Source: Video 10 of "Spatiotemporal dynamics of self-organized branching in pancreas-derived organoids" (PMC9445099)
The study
The authors embed single primary mouse pancreatic ductal adenocarcinoma (PDAC) cells in floating collagen I gels, let each grow into an organoid over about 13 days, and film cell motion and the surrounding matrix at different ages.

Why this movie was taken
It belongs to a set made at different ages to follow the collagen around organoids. This one is at day 13–14; no drug is mentioned. The main line comes from Ptf1a-Cre; Kras-G12D mice, but the genotype is not stated for this movie. Single panel: bright field (grey) shows the organoid as a dark branched body; green dots are 3 µm fluorescent beads mixed into the collagen before it set, so their displacement reports movement of the matrix. Confocal maximum projection of 195 slices, 4.99 µm apart; one image every 15 min, printed clock 00:00:00 to 17:45:00 (hh:mm:ss). Scale bar 100 µm.

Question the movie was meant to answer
Do the beads in the collagen around the organoid move at this age, and if so where, in which direction and how far, relative to the branches?

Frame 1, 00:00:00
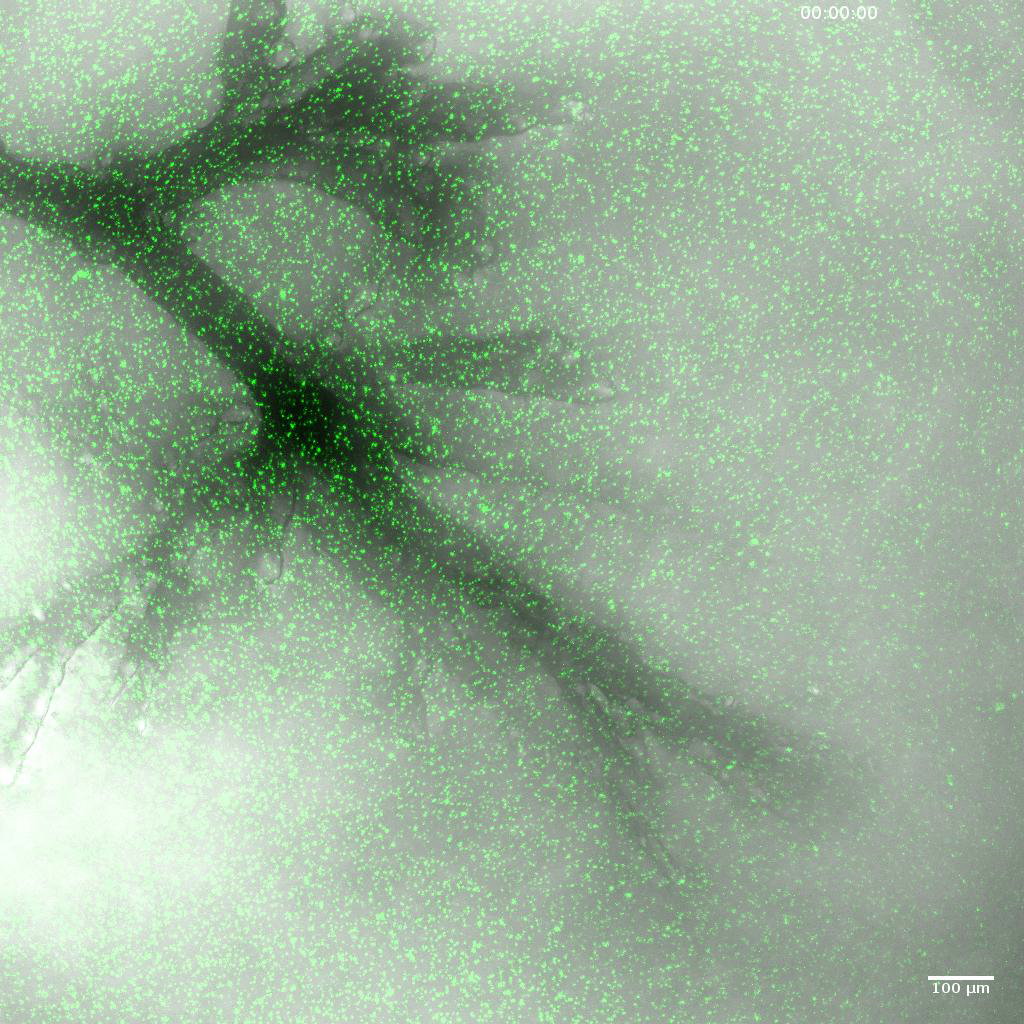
A pancreatic cancer organoid, descended from a single ductal cell, has built a multicellular branched tree inside collagen I. Its cells hold together through cell–cell junctions and grip the fibres through integrins; actomyosin contraction can pull the network inward, while proliferation, advancing tips or lumen pressure can push it outward. Proteases and lasting fibre rearrangement can also remodel the gel. Earlier work on these organoids describes invasive elongation, followed by branch thickening and lumen formation around this age. The beads, trapped in the gel when it set, will show whether these mature branches still displace the matrix: toward the branch suggests traction, away suggests expansion, and a shared shift of all beads would suggest gel drift.

At day 13–14 the architecture is already elaborate. A thick trunk, roughly 100 µm or more across, forks into arms that divide into finer branches, several with rounded ends. The darkest junction probably marks thick or overlapping tissue blocking the light. No lumen can be resolved, which does not exclude one. Beads surround the branches without an obvious depleted or compacted rim, and those over the tissue may lie above or below it, because depth is collapsed. One frame cannot reveal motion or stored tension; this is the reference position.

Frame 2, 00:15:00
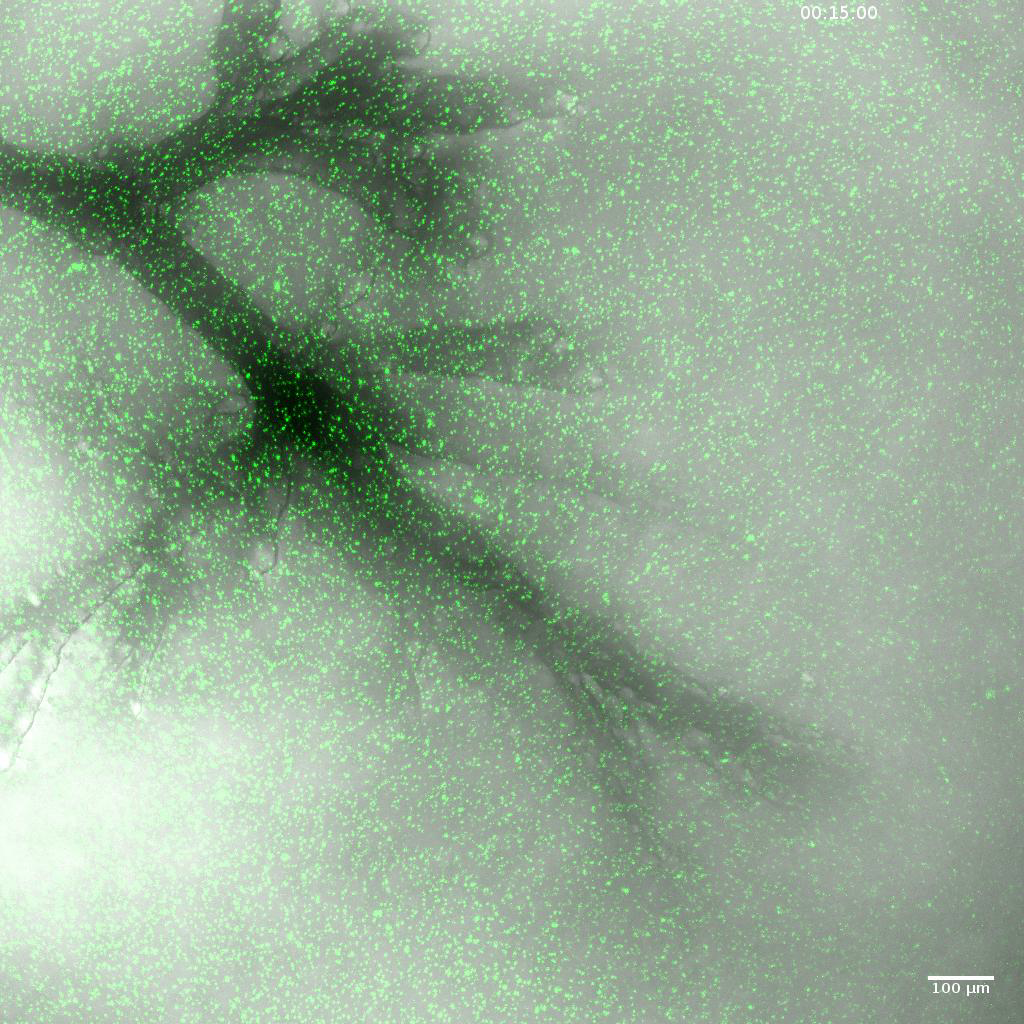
The organoid and its collagen moved together in these 15 minutes, so most of this displacement is bulk motion of the gel rather than pulling or pushing by individual branches. The trunk, the thick junction, the branch ends and nearby beads all shift in roughly the same direction, back toward the part of the trunk that leaves the field, by about 14 µm. Beads on opposite sides of the trunk move the same way instead of converging on it or being pushed apart, and the branches keep their form.

A floating gel is free to slide or settle, so drift early in filming is the simplest explanation. Bead shifts range only from about 11 to 16 µm, and the matrix beyond the distal branches moves about 2 µm farther along the long axis of the field than the matrix near the trunk. If that small difference persists, it could mean collective contraction toward the organoid's main body, probably actomyosin-driven, but tilt of the gel could also produce it. One thin, bright-tipped spur on the lower-left arm shifts about 28 µm, twice as far as the beads around it. It may be pulling back through the collagen, or lie at a depth that slid farther. No tip advance or new branch stands out once the common shift is discounted.

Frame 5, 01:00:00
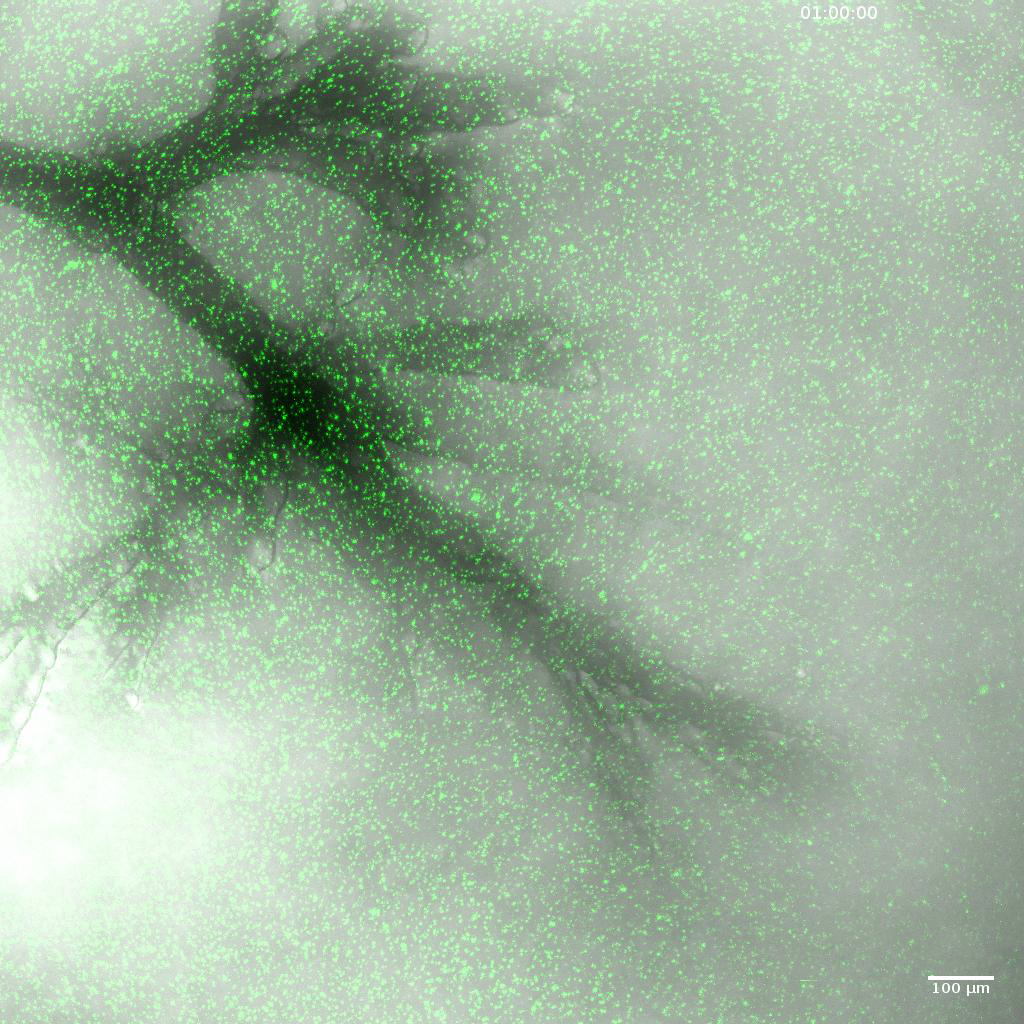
The common slide of the gel has slowed sharply, and a small difference between proximal and distal matrix has persisted, which now favours a weak inward contraction of the collagen and organoid together. Beads beside the trunk and thick junction moved about 5–6 µm in 45 minutes. Those beyond the distal branches moved about 6–8 µm back toward the organoid's body. The relative shortening is only about 0.1–0.2%, with no measurable rotation, so simple turning of the gel does not explain it, although residual settling or tilt could still contribute.

Most branch ends travel roughly with their surrounding beads, so the cells are probably holding the fibres rather than sliding through them. The thin spur on the lower-left arm is an exception, drawing back a further 6–7 µm or so relative to the beads beside it. Actomyosin tension, passed through cell–cell junctions and integrins, is a likely source of the pull, but neither tension nor adhesion is labelled. No branch visibly grows or splits.

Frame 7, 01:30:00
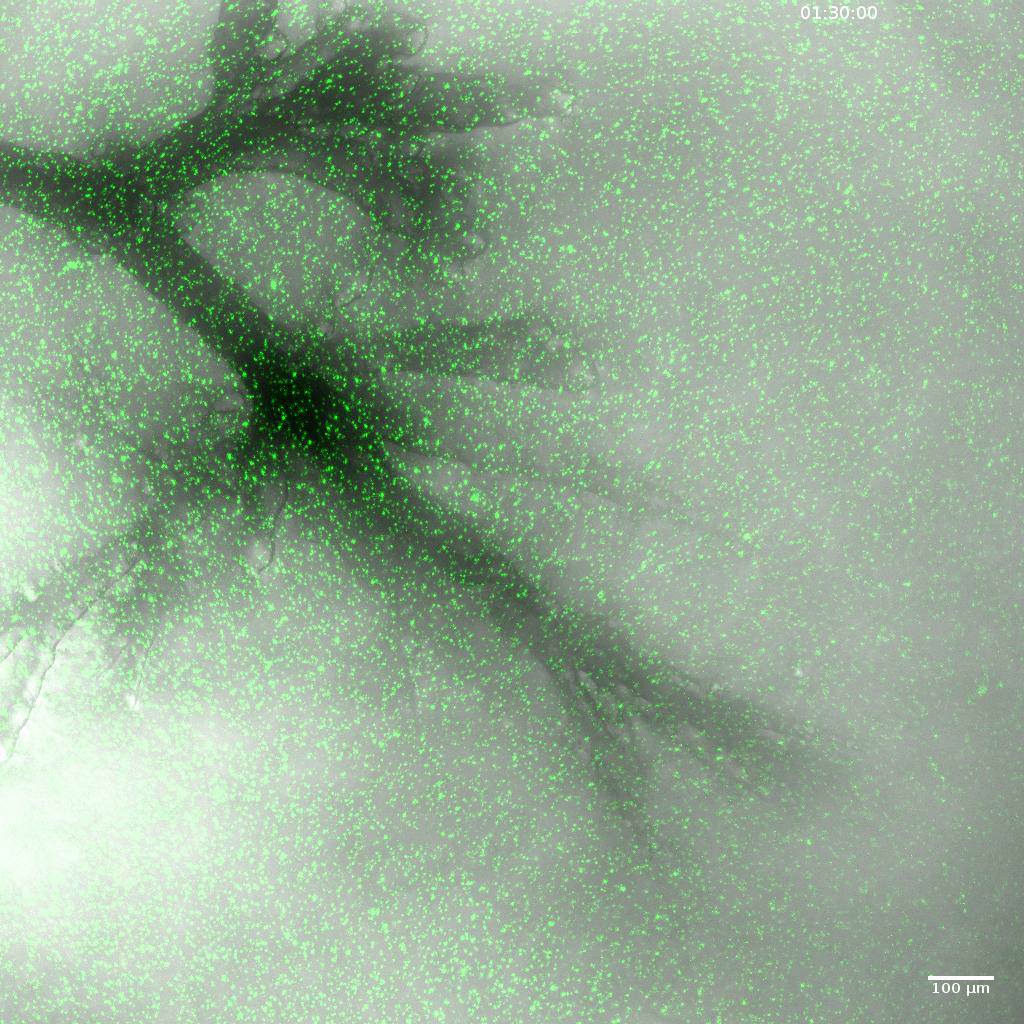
The organoid and its collagen have almost stopped sliding. Beads beside the trunk and thick junction move about 1 µm or less over these 30 minutes, and the trunk and rounded branch ends stay with them. Beads beyond the distal branches move about 1.5–2.5 µm, still toward the organoid's body.

The common slide has fallen from about 6 µm in 45 minutes to about 1 µm in 30, as expected of a floating gel coming to rest after being moved to the microscope. The small convergence of distal on proximal matrix has slowed less, still amounting to about 0.05% along each axis in half an hour. That leaves room for a weak pull by the cells alongside the settling, but a difference of about a micrometre cannot decide between them. Beads report displacement, not force, so cells could also hold the fibres under tension that the collagen's elastic resistance balances. No branch visibly advances or splits.

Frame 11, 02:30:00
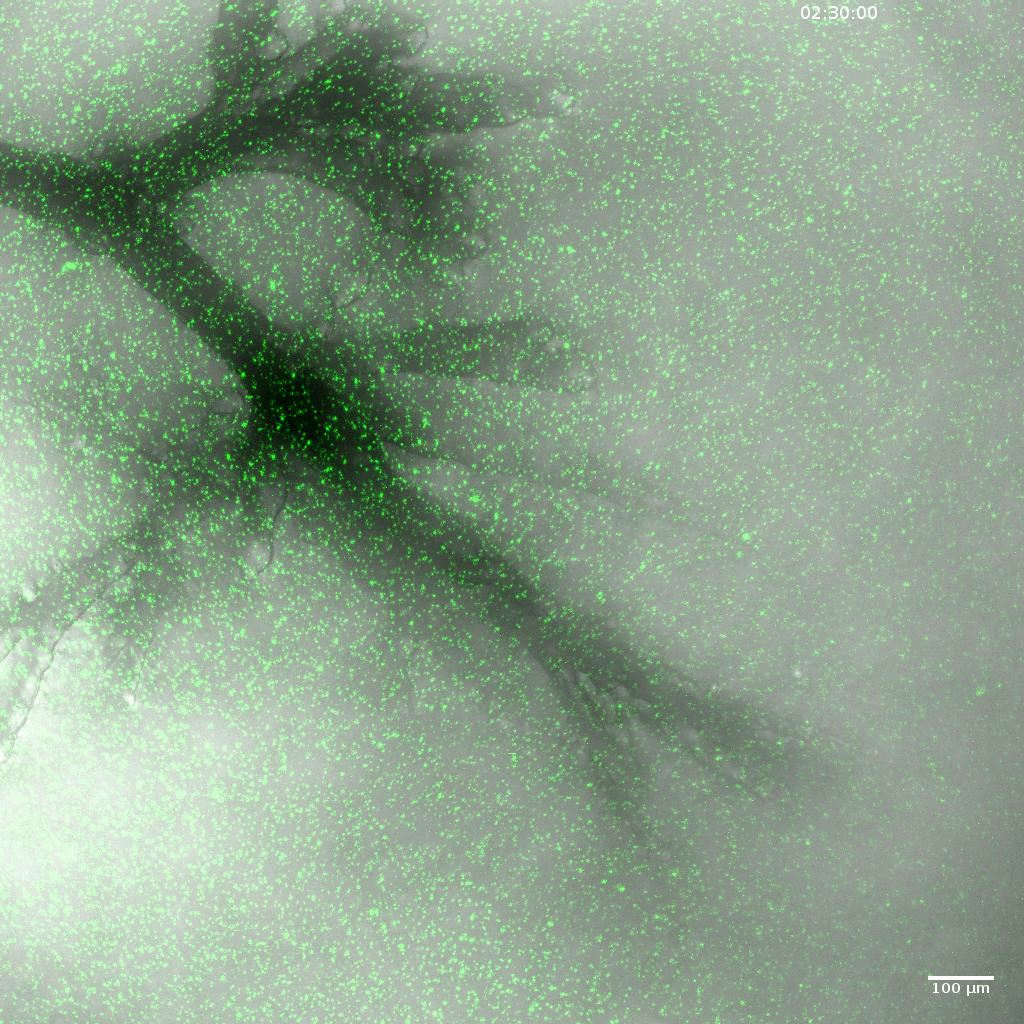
The organoid and its collagen stay almost still over this hour, with no resolvable pulling or pushing by individual branches. Bead clusters beside the trunk, along the lower main branch and beyond the distal ends all shift by only about 1–3 µm, roughly in the same direction, while the trunk and rounded tips hold their shape and spacing to within a similar margin. Because the far matrix no longer moves more than the near matrix, inward contraction paused or was too weak to register in this hour, which fits slow residual settling of the floating gel.

The cells may have reached a balance in which any actomyosin tension is matched by the stiffness of the surrounding collagen, though low contractility would look the same. Growth or lumen pressure could also continue too slowly to register in an hour. The fainter beads in places probably reflect imaging, such as bleaching or focus, rather than loss of matrix.

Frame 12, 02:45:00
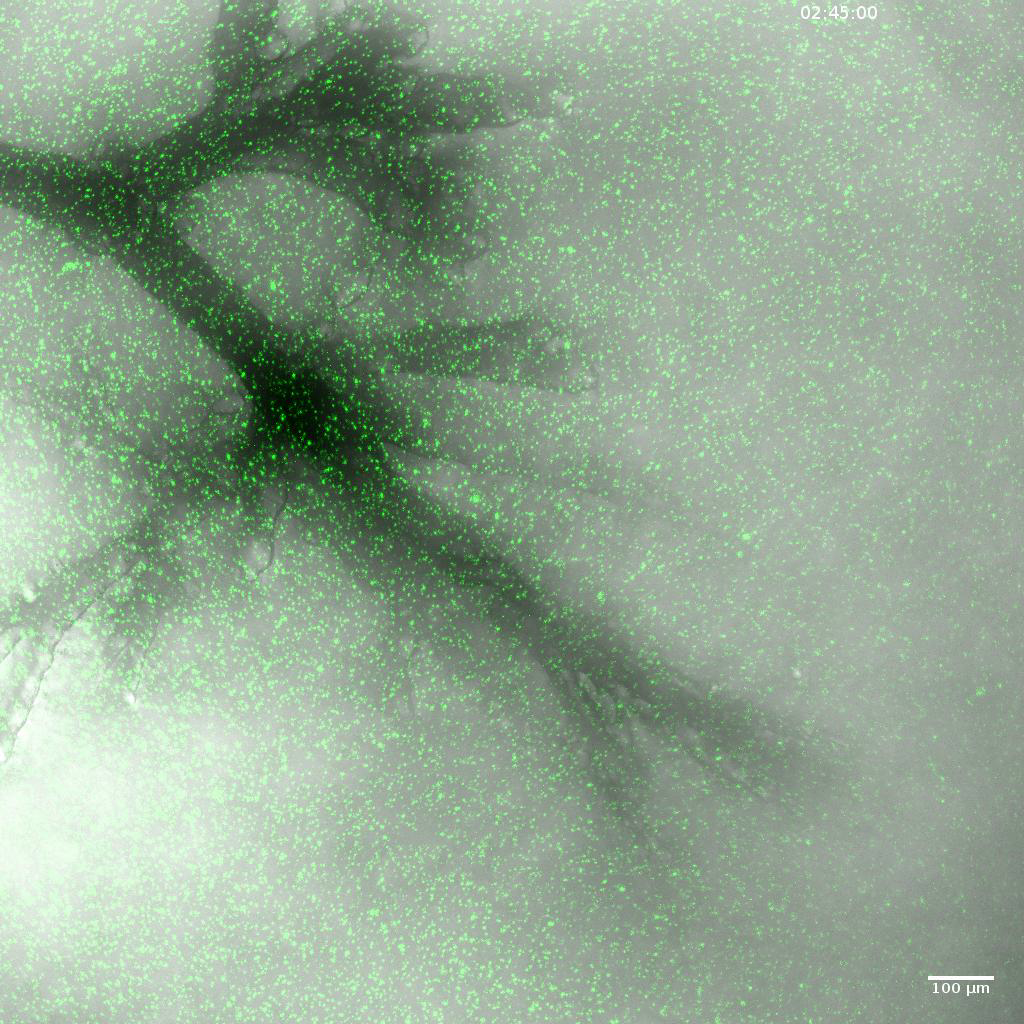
The organoid and its collagen stay mechanically quiet over these 15 minutes, with no resolvable traction or expansion. Bead clusters beside the trunk, in the collagen pocket enclosed between the two main arms, along the lower branch and beyond the distal ends all keep their places to within about 2 µm. The slow shared shift of the previous hour is too small to detect over this shorter interval.

The enclosed pocket is informative because tissue borders it on several sides: if the arms were actively shortening or swelling, its beads should spread toward its margins or crowd together, and they do neither. Balanced tension or low contractility would both give this stillness. A few tip outlines soften or sharpen, as near the inner edge of the pocket, but the beads there do not shift, so slight focus change is likelier than cell protrusion or retraction.

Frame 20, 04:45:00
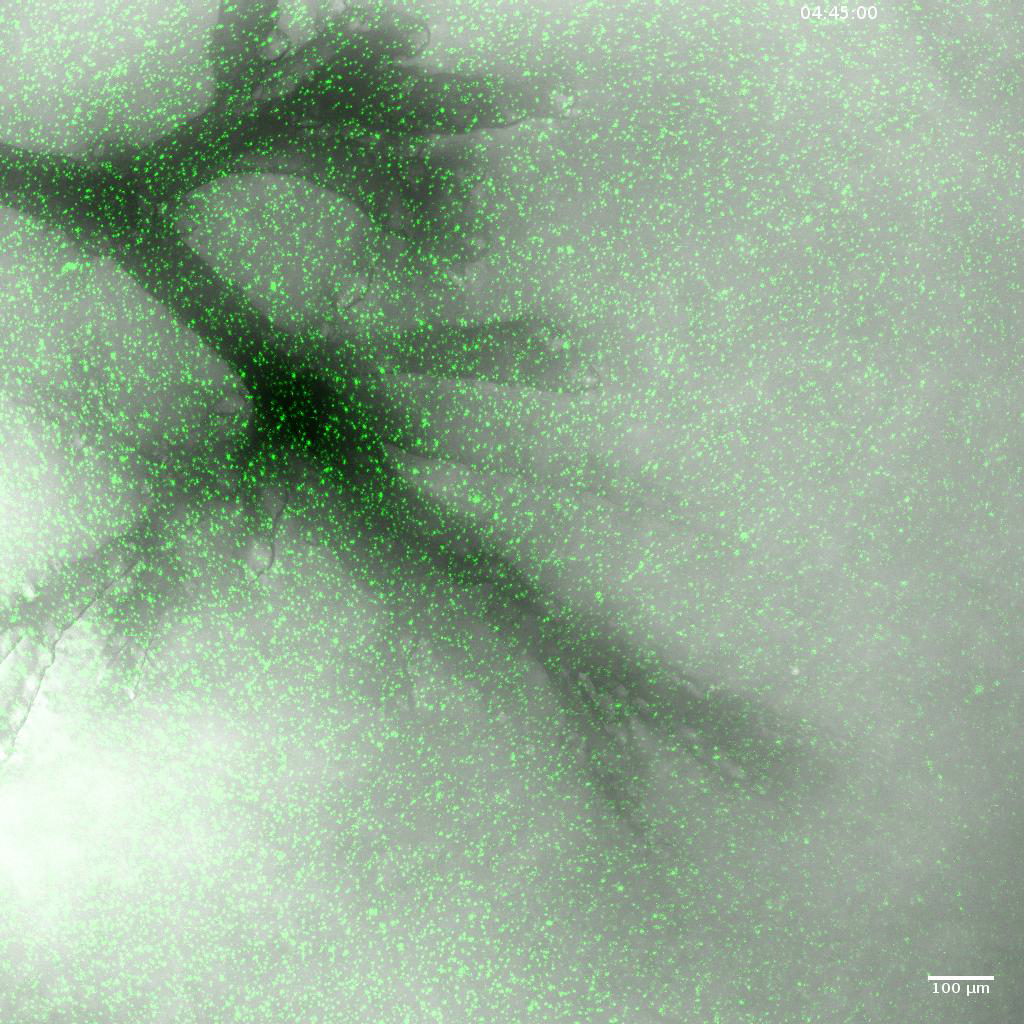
The organoid and its collagen are drawing together very slowly. Over these two hours the beads beside the trunk, over the thick junction and in the enclosed pocket stay in place within about 1 µm, while those beyond the long lower branch, the slender arm and the right-hand arms move about 2–4 µm nearer the organoid's body. Spread across more than a millimetre, that is a shortening of about 0.1–0.2%, small but graded with distance, so it is not a rigid slide.

Weak actomyosin traction, with collagen yielding slowly under load, could produce this gradient, but so could residual gel relaxation. No bead crowds against or retreats from an individual arm, and the trunk does not visibly widen. The thin, bright-tipped spur on the lower-left arm has drawn back by about 6–7 µm relative to the beads beside it, so its cells are probably retracting through the matrix rather than advancing. Fine granular outlines inside the lower fork have altered, possibly as cells shift within the branch, but defocus could do the same, and the branch itself has not advanced.

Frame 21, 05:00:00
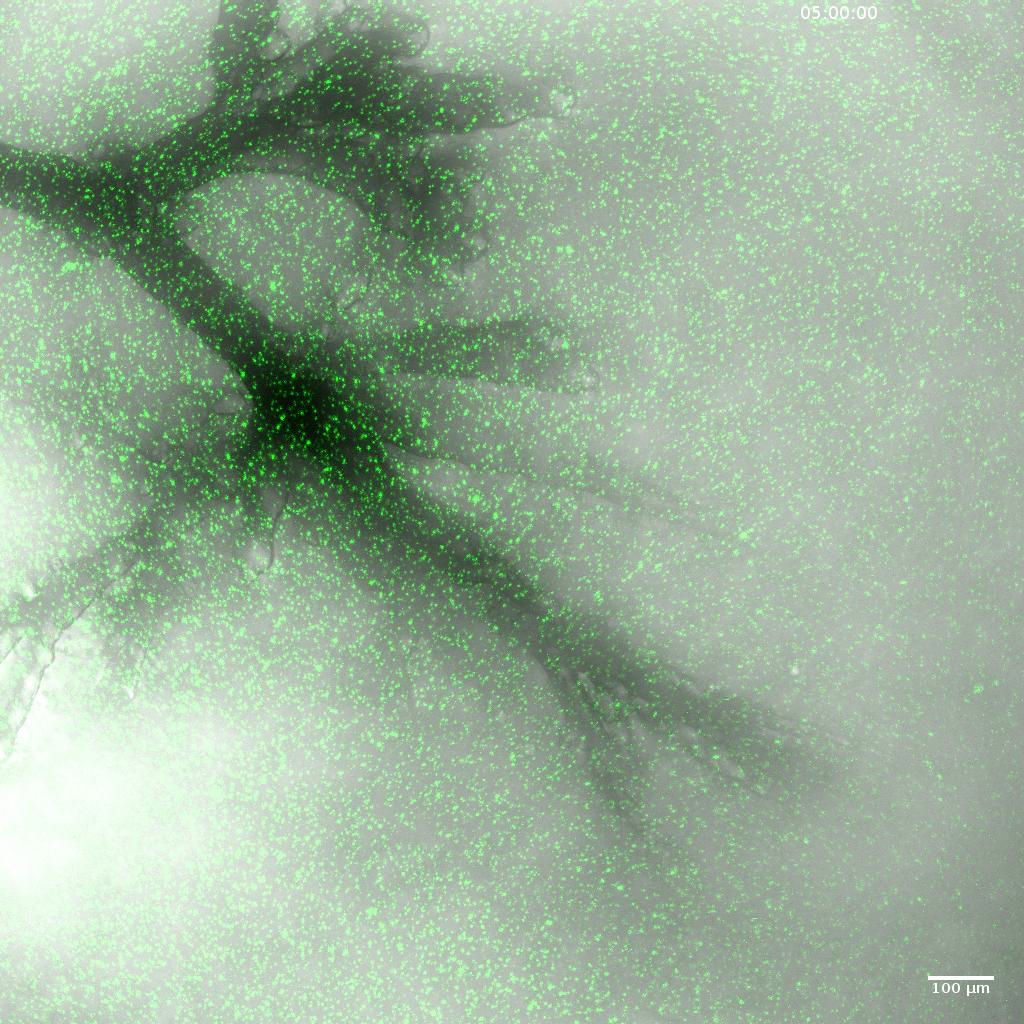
The organoid and its collagen show no resolvable movement over these 15 minutes. Beads beside the trunk, along the long lower branch and beyond the right-hand arms stay in place within about 1 µm, as does the small rounded bud beneath the thick junction. At the pace of the previous two hours, inward creep would amount to less than half a micrometre here, so this interval cannot test it.

A slender arm running from the junction between the right-hand branches and the lower branch now stands out slightly further into the matrix, and the far ends of the lower fork look a little more streaked. Growth is unlikely: several outlines change together within one interval, without displacing nearby beads, and the arm is no darker against the matrix than before. A small shift in bright-field focus or contrast probably reveals tissue already there. Some of the altered outlines inside the lower fork at 04:45 may have the same cause.

